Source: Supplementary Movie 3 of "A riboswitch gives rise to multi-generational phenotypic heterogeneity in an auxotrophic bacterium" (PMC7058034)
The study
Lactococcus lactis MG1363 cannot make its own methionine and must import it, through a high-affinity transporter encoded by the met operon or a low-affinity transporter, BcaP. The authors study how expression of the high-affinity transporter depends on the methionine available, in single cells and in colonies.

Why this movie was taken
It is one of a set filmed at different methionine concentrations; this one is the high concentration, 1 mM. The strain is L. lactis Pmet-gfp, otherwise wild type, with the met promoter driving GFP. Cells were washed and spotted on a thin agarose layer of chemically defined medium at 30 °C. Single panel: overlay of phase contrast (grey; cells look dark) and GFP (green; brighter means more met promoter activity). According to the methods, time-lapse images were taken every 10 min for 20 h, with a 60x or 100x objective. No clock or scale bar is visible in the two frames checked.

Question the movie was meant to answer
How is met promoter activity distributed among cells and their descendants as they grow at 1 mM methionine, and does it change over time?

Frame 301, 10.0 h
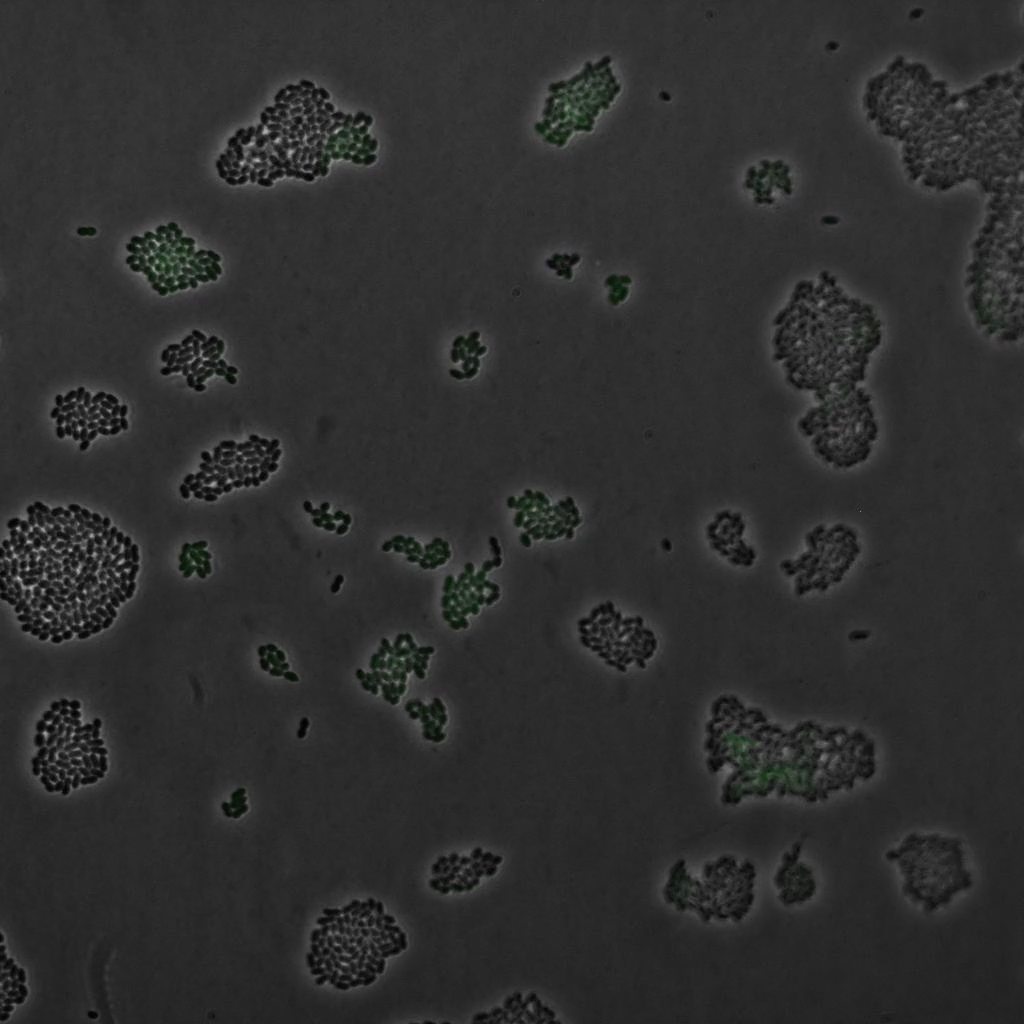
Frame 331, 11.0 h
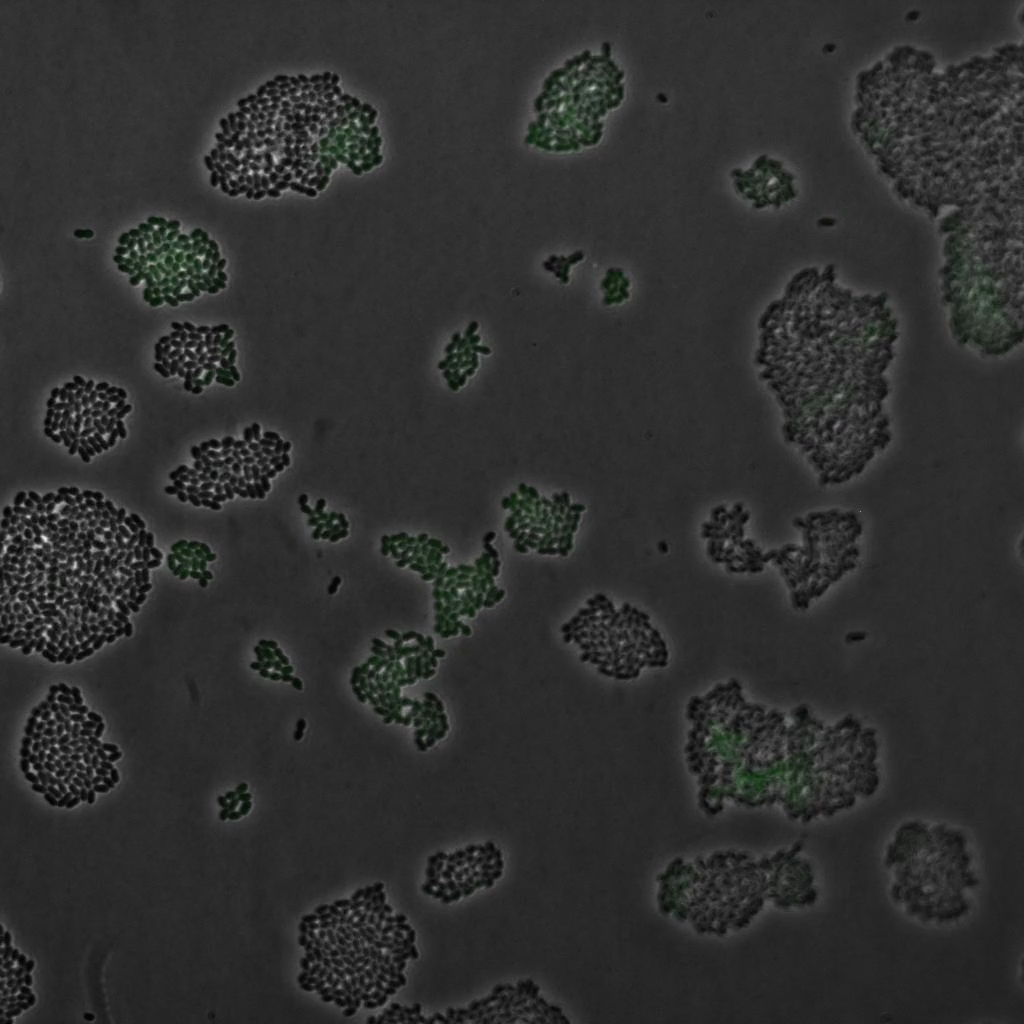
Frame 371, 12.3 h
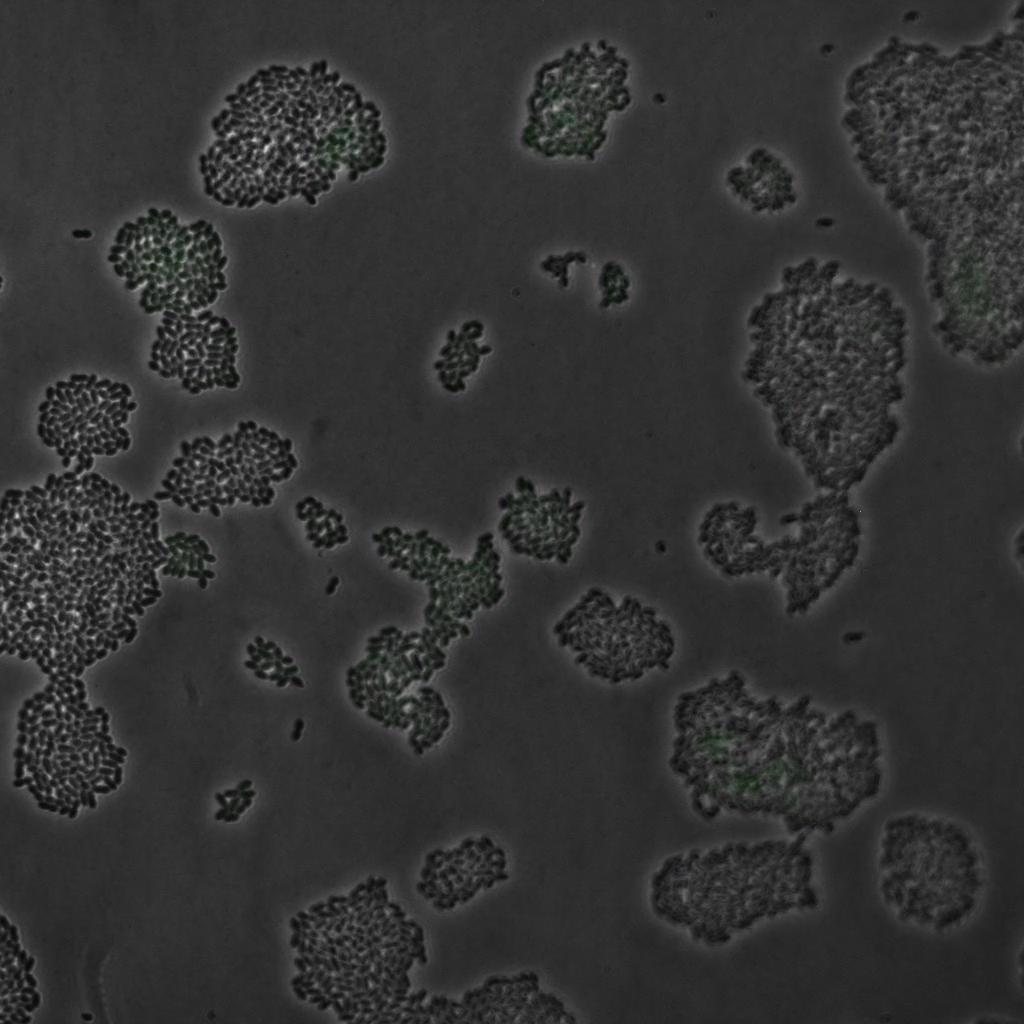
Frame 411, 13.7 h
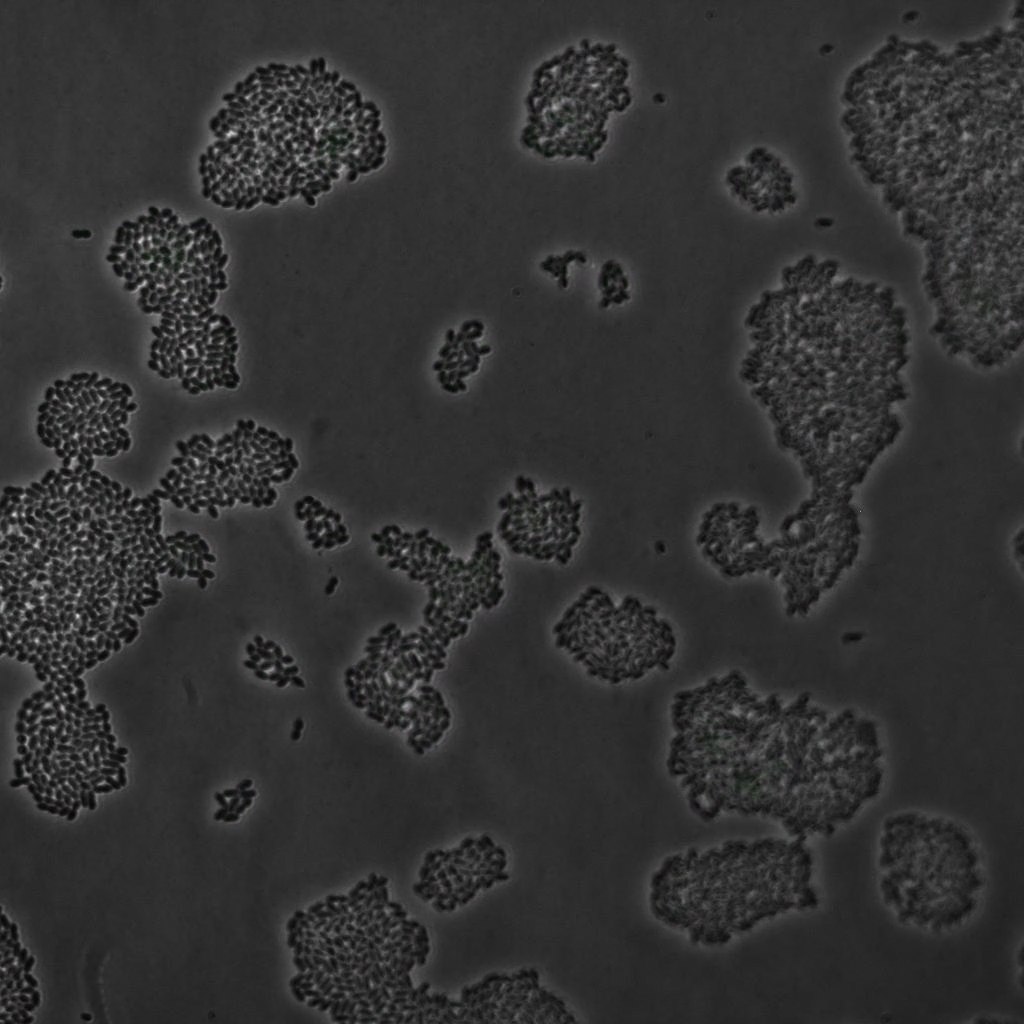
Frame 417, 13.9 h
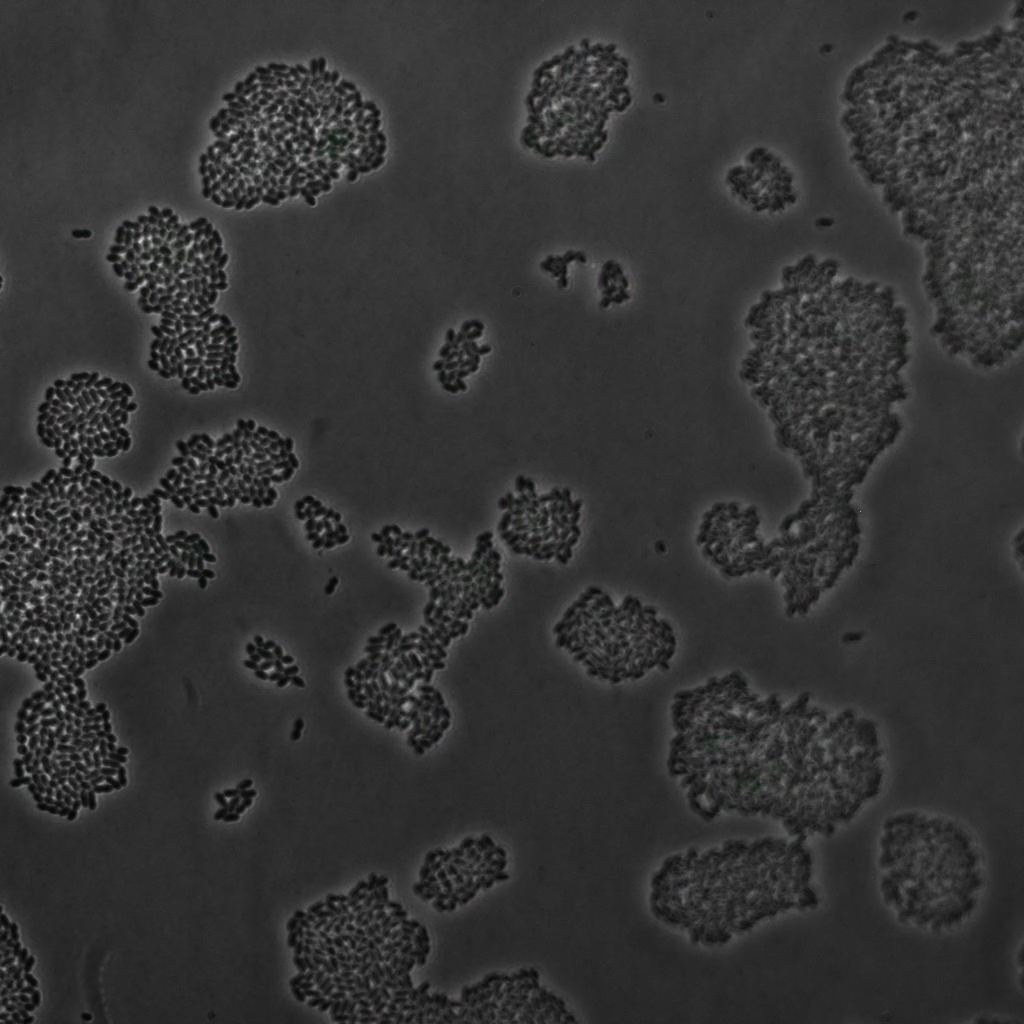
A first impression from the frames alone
GFP fluorescence collapses everywhere as growth stops. Seen: GFP stops rising at about 11-11.3 h, drops steeply from about 11.7 h, and is nearly gone by 13.7 h although colonies hardly enlarge. Dilution therefore cannot explain it, and even an undivided pair darkens. Known: GFP is usually stable, and GFP fluorescence falls at low pH. Inference: acid quenching of the cytoplasm, regulated proteolysis on entry to stationary phase, or loss exposed by halted synthesis. The earlier notes say GFP stays bright at arrest at 0.025 mM methionine, so arrest alone is not enough.

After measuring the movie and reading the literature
Bacterial reporter glow fades as growth slows
In one movie of milk bacteria at high methionine, all 22 measured green patches dim within about two hours as growth slows; acid dimming of the fluorescent protein is the likeliest cause but was not tested, and the paper's "no green cells" picture shows this field after the fade.

What caused the fading could not be tested: no movie here carries a pH reading, a constitutive GFP, a neutralisation step or a fluorescent standard. What follows on cause is inference.

What is seen is clear. At 1 mM methionine, Lactococcus lactis lineages differ in met-promoter GFP at 10-11 h. Then all 22 regions that were green at the peak fade, 20 of them below a fifth within 1.7 h. Half-times lie between 11.6 and 12.2 h. The field total drops about 98% by 13.9 h while footprint grows about 20%, so dilution is not enough. Two corrections to the first reader: growth is slowing rather than finished, and the signal drops below a display floor rather than to zero. A third concerns synchrony. Only two green non-growing cells could be followed; both faded, but both began at about 10 h and one was dark before the field peaked.

Other movies give mixed support. Total GFP falls in three of three independent movies that reach slowed growth: Movie 8, Movie 5 and, late and by about a third, Movie 2. None collapses as fully. Movie 4 repeats Movie 2, and Movie 1 ends too early.

Acid is the likeliest cause, at about 55%. Another group reads cytoplasmic pH in this same strain from GFP dimming, and finds GFP stable in stationary cells at neutral pH. In Movie 8, 17 regions first dim by one common factor, as quenching would give. Pair A lost about 10% over 28 exposures and then about 70% in 13, more than bleaching at that earlier rate. Against this: Movie 3 does not fit one quench factor with one floor, the common factor in Movie 8 fails late, Movie 2 carries as much footprint yet keeps most of its GFP, and the late rise in Movie 5 is partly additive. Faint recovery in Movie 3 appears in only 9 of 22 regions, near the coding limit. Proteolysis, bleaching and an instrument change remain open.

The source text found says fluorescence does not change. Fig. 1c, shown as 1 mM without heterogeneity, is this field after the fade. That narrows what Fig. 1c alone can show; it does not overturn the paper. Population data and 48 h colonies independently show low expression at 1 mM, and Movie 3's green is dim even at its peak. The value is a caution about reading GFP late in acid-producing bacteria, a new instance of a known effect if acid is the cause. A pad of the authors' own Pusp45-gfp strain, or buffer on faded colonies, would decide.

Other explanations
Dilution after promoter shut-off: seen to be insufficient; field total falls about 98% while footprint grows about 20%, and non-growing cells fade (2 of 2).
Regulated proteolysis: 15%. For: field-wide loss, early fading of cells that do not grow. Against: stable GFP in stationary MG1363 at neutral pH in another study. Not tested here.
Photobleaching once synthesis stops: 12% as main cause. 100% xenon, 0.8 s every 10 min. Against: pair A bound of about 0.4% per image, but that assumes no hidden synthesis; Movie 8 late loss about 1% per image against about 6% early.
Lamp, exposure or display change: 13%. For: no standard in field, black-level cut, imperfect fit to a single quench factor. Against: gradual over about 12 images; falls in Movies 5 and 8 come at other movie times.
Oxygen limitation under a sealed coverslip: 5%; would stop maturation, not dim mature GFP.
Focus: rejected for Movie 3. In Movie 5 the sharpness measure changes 1.54 to 2.18 during its fall, so Movie 5 is weaker support.

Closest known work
PMC8719527 (opened) is nearest: MG1363, constitutive chromosomal GFP, CDM, 30 °C. Same: GFP dims as the cytoplasm acidifies in stationary cells. Differs: liquid culture and flow cytometry, no met reporter, no live time course. What is left as new: only the time course on pads in this reporter strain and the fact that the published 1 mM snapshot postdates it.
PMC3700934: listing only; acid stress in MG1363, not opened.
PMC7058034: source, opened.

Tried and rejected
Dilution, focus, drift and repeated frames were checked and do not explain Movie 3. A single quench factor with a fixed floor was tried and did not fit Movie 3, so no residual GFP is quoted. The first reader's 'stays bright at arrest at 0.025 mM' holds only in part: GFP peaks at frame 97-98 after growth slows, then 28 regions fall to a median 0.65 by frame 121. No travelling front: position coefficients are weak and brightness dominates. Strict synchrony is dropped because of the two non-growing cells. The partial return is kept as weak: 9 of 22 regions, first seen just after a keyframe, though keyframes 497 and 577 show no such dip.

